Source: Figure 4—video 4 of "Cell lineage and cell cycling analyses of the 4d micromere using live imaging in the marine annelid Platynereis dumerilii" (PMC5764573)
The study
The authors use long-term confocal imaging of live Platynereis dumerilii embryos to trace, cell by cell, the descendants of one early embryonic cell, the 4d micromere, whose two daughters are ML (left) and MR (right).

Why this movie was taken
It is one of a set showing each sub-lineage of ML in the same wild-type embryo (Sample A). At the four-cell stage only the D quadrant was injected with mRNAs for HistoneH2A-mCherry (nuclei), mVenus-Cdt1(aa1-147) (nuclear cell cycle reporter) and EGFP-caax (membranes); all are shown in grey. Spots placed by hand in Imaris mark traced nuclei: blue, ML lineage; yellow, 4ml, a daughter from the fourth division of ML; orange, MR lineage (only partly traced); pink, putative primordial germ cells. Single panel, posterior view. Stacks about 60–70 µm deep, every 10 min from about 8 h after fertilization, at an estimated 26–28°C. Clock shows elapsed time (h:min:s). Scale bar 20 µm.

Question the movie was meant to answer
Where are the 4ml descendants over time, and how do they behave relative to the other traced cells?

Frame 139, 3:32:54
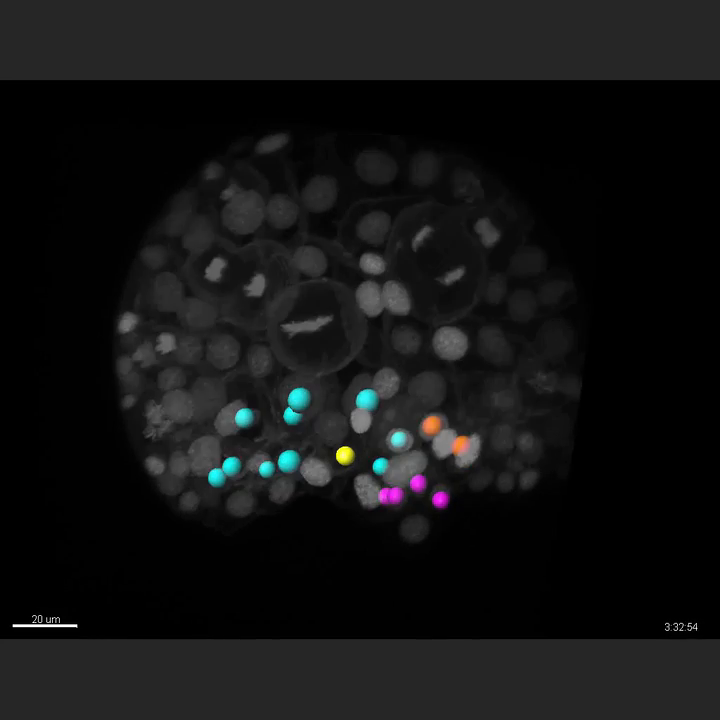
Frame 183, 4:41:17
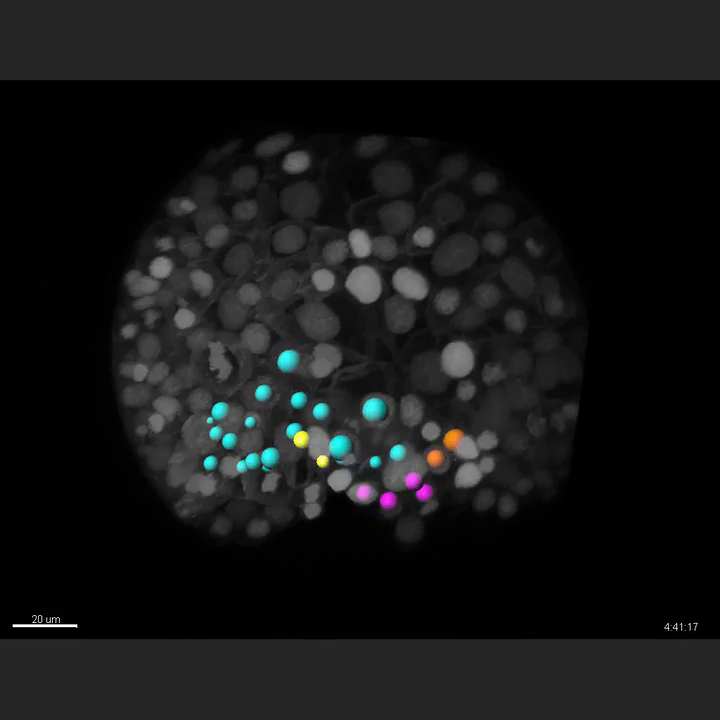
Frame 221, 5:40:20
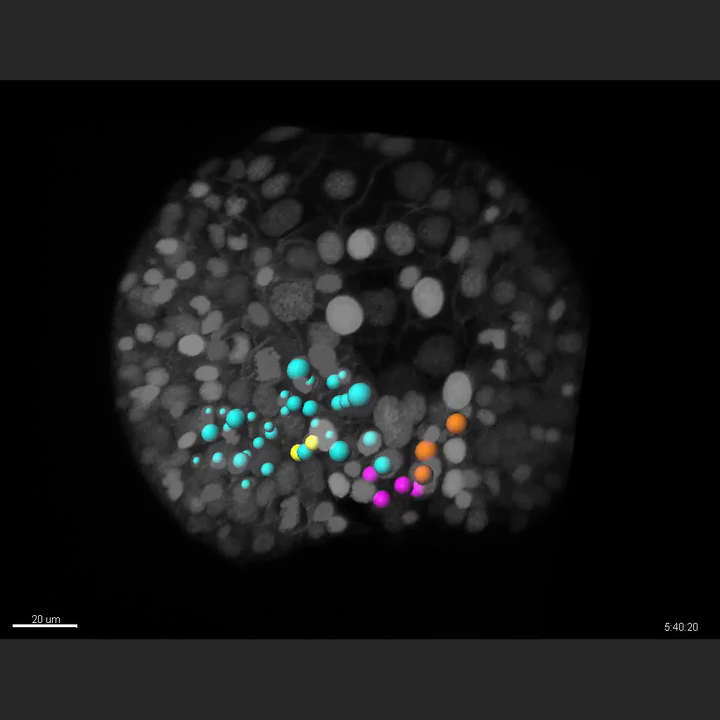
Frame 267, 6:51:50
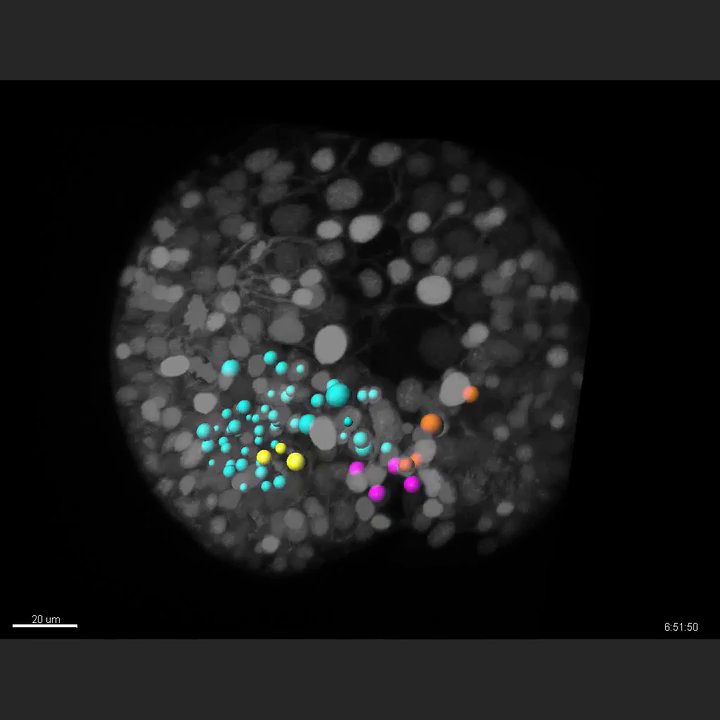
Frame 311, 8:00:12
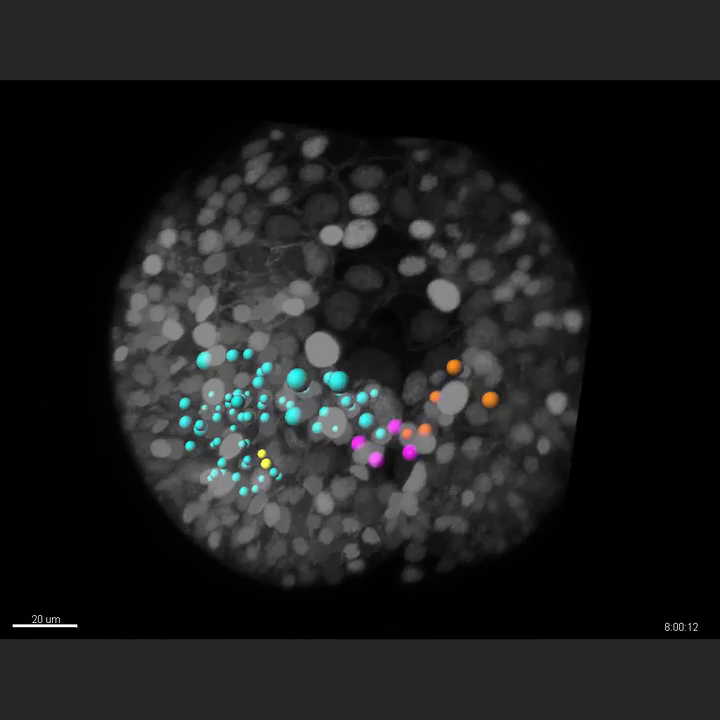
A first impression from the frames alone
A few bright nuclei stay undivided for hours and separate into an apparently bilateral set. Seen: at 3:32 a small group of unusually bright, smooth nuclei lies near the midline among mitotic neighbours. One can be followed frame to frame to 10:10, about 6.5 h, as a large bright nucleus with no condensed chromosomes in any sampled frame. A near neighbour and a third nucleus on the MR side follow similar courses. The first two start less than about 10 µm apart and end on opposite sides of the weakly labelled area. From about 6:05 another bright nucleus sits beside the ML band, roughly opposite the one beside MR. Known: Cdt1 fragments often accumulate outside S phase, and histone label is not diluted without division. Inference: these may be ectodermal cells that leave the cycle early and differentiate, for example as ciliated, sensory or pygidial precursors. The notes treat the ectoderm only as dividing neighbours.

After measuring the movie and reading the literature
Early non-dividing cells ringing the worm's future anus
In one closely tracked marine worm embryo, four cells flanking the future anus showed no division for hours after birth while their neighbours kept dividing, which suggests (without a cilia marker) that they may be founders of the larva's rear ciliary band.

What cannot be shown comes first: no cilia or fate marker, EdU or original stack was available, so the identity of these cells is inference.

The first reader noticed a few bright, smooth nuclei that seem never to divide. In Sample A I traced four, and 4 of 4 show no mitosis at any sampled time point from 2:52 to at least 10:10, while neighbours divide throughout. One of the four, D, is clear only in the colour movie. Two, A and B, appear when two adjacent cells, one each side of the midline, divide together between 2:40 and 2:52. They begin 10 um apart and end about 44 um apart in projection.

The birth supplies its own control. In the 50 minutes after it, nuclear mVenus-Cdt1 doubles in A and B, whereas in E, the sister of B, it falls from 116 to 38 in one step, as in a cycling cell. The measurement can therefore see what A, B and C lack. All four stay near the display ceiling for about six hours. Two results cut against a tidy story: T, the sister of A, also stays bright, so the set is not exactly four; and mVenus declines slowly late in all four.

In Sample B, a separate embryo, three of four comparable nuclei stay undivided for about 4.4 hours; the fourth is lost to saturation and births were not recovered. Sample C agrees only by eye.

The authors label the adjoining dark area 'Posterior end (future anus)'. Starunov and colleagues describe the telotroch as bilateral crescents around the future pygidium, made of 'only two pairs' of multiciliated cells beside the proctodeum, with cilia at 30 hpf. Since the source paper shows that ciliated cells leave the cycle with high mVenus, telotroch founders are my best guess, at about even odds. Paratroch, other pygidial ectoderm, or cells arrested without differentiating, as the pPGCs are, remain open. Descent from 2d was not traced.

The paper shows these nuclei, unlabelled, in Figure 3 and in the mVenus-only panels of Figure 4 supplement 1. The general rule and the band's anatomy are known. What I did not find in print, in ten mostly abstract-level searches, is the birth, early arrest and separation of this set, seen in one embryo; older nereid lineage papers could not be consulted. Tracing the original stacks of Samples A-C into ciliated larvae, with acetylated tubulin and an EdU pulse, would decide.

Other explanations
1) Third-segment paratroch (0.1): the paper labels bright posterior troch nuclei paratroch and shows EdU exclusion at 36-72 hpf. Against: in PMC4357181 the third-segment paratroch appears later, ventrally and dorsally, complementary to the telotroch.
2) Other early-differentiating pygidial, gland or sensory ectoderm, or arrested but undifferentiated cells (0.3): not excluded by anything measured.
3) Very slow cycling with long G1 (0.04): 4d cells lose mVenus every few time points and E does so at once; A, B, C show only slow late decline.
4) G2 arrest or endocycling (0.03): mVenus is lost in S and early G2 according to the paper; large nuclei and rising mCherry keep it open.
5) Projection swaps or saturation (0.03): saturation hides variation above the ceiling; but nuclei are followed in two renderings and the two-colour trace to a check is below the ceiling.
6) Uneven mRNA inheritance (0.02): E inherits the same dose as B (green 105 versus 87 at birth) and then loses mVenus.

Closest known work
Nearest opened: PMC5764573 (source): same reporter, same rule of cell-cycle exit for prototroch and paratroch cells and pPGCs, and the same nuclei displayed unlabelled. PMC4357181 (Starunov 2015, opened): same position and bilateral arrangement for the telotroch in fixed larvae from 30 hpf; no births or cell-cycle data. Left as new: timing of birth (about 15.5 hpf equivalent), early mVenus rise, parentage of A and B, and their separation, in one embryo.
Abstract only, not opened: PMC5655816 (nemertean trochoblasts), PMC2949861 (Capitella fate map), PMC6805352 (Platynereis head lineage). Wilson 1892 and Ackermann 2005 are cited by the source and were not readable here; they may give parentage.

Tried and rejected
A and B as sisters: rejected on plate orientation. D starting at 6:05: rejected. Grey brightness as a Cdt1 measure: rejected because it saturates. Automated backward tracks in Samples A and B: not trusted before birth or where they slip. 'Only the four arrest': rejected, since T stays bright too. S-phase re-entry as the cause of the late mVenus fall: not supported because it is slow, but not tested. Sample C tracking: not attempted because of saturation.

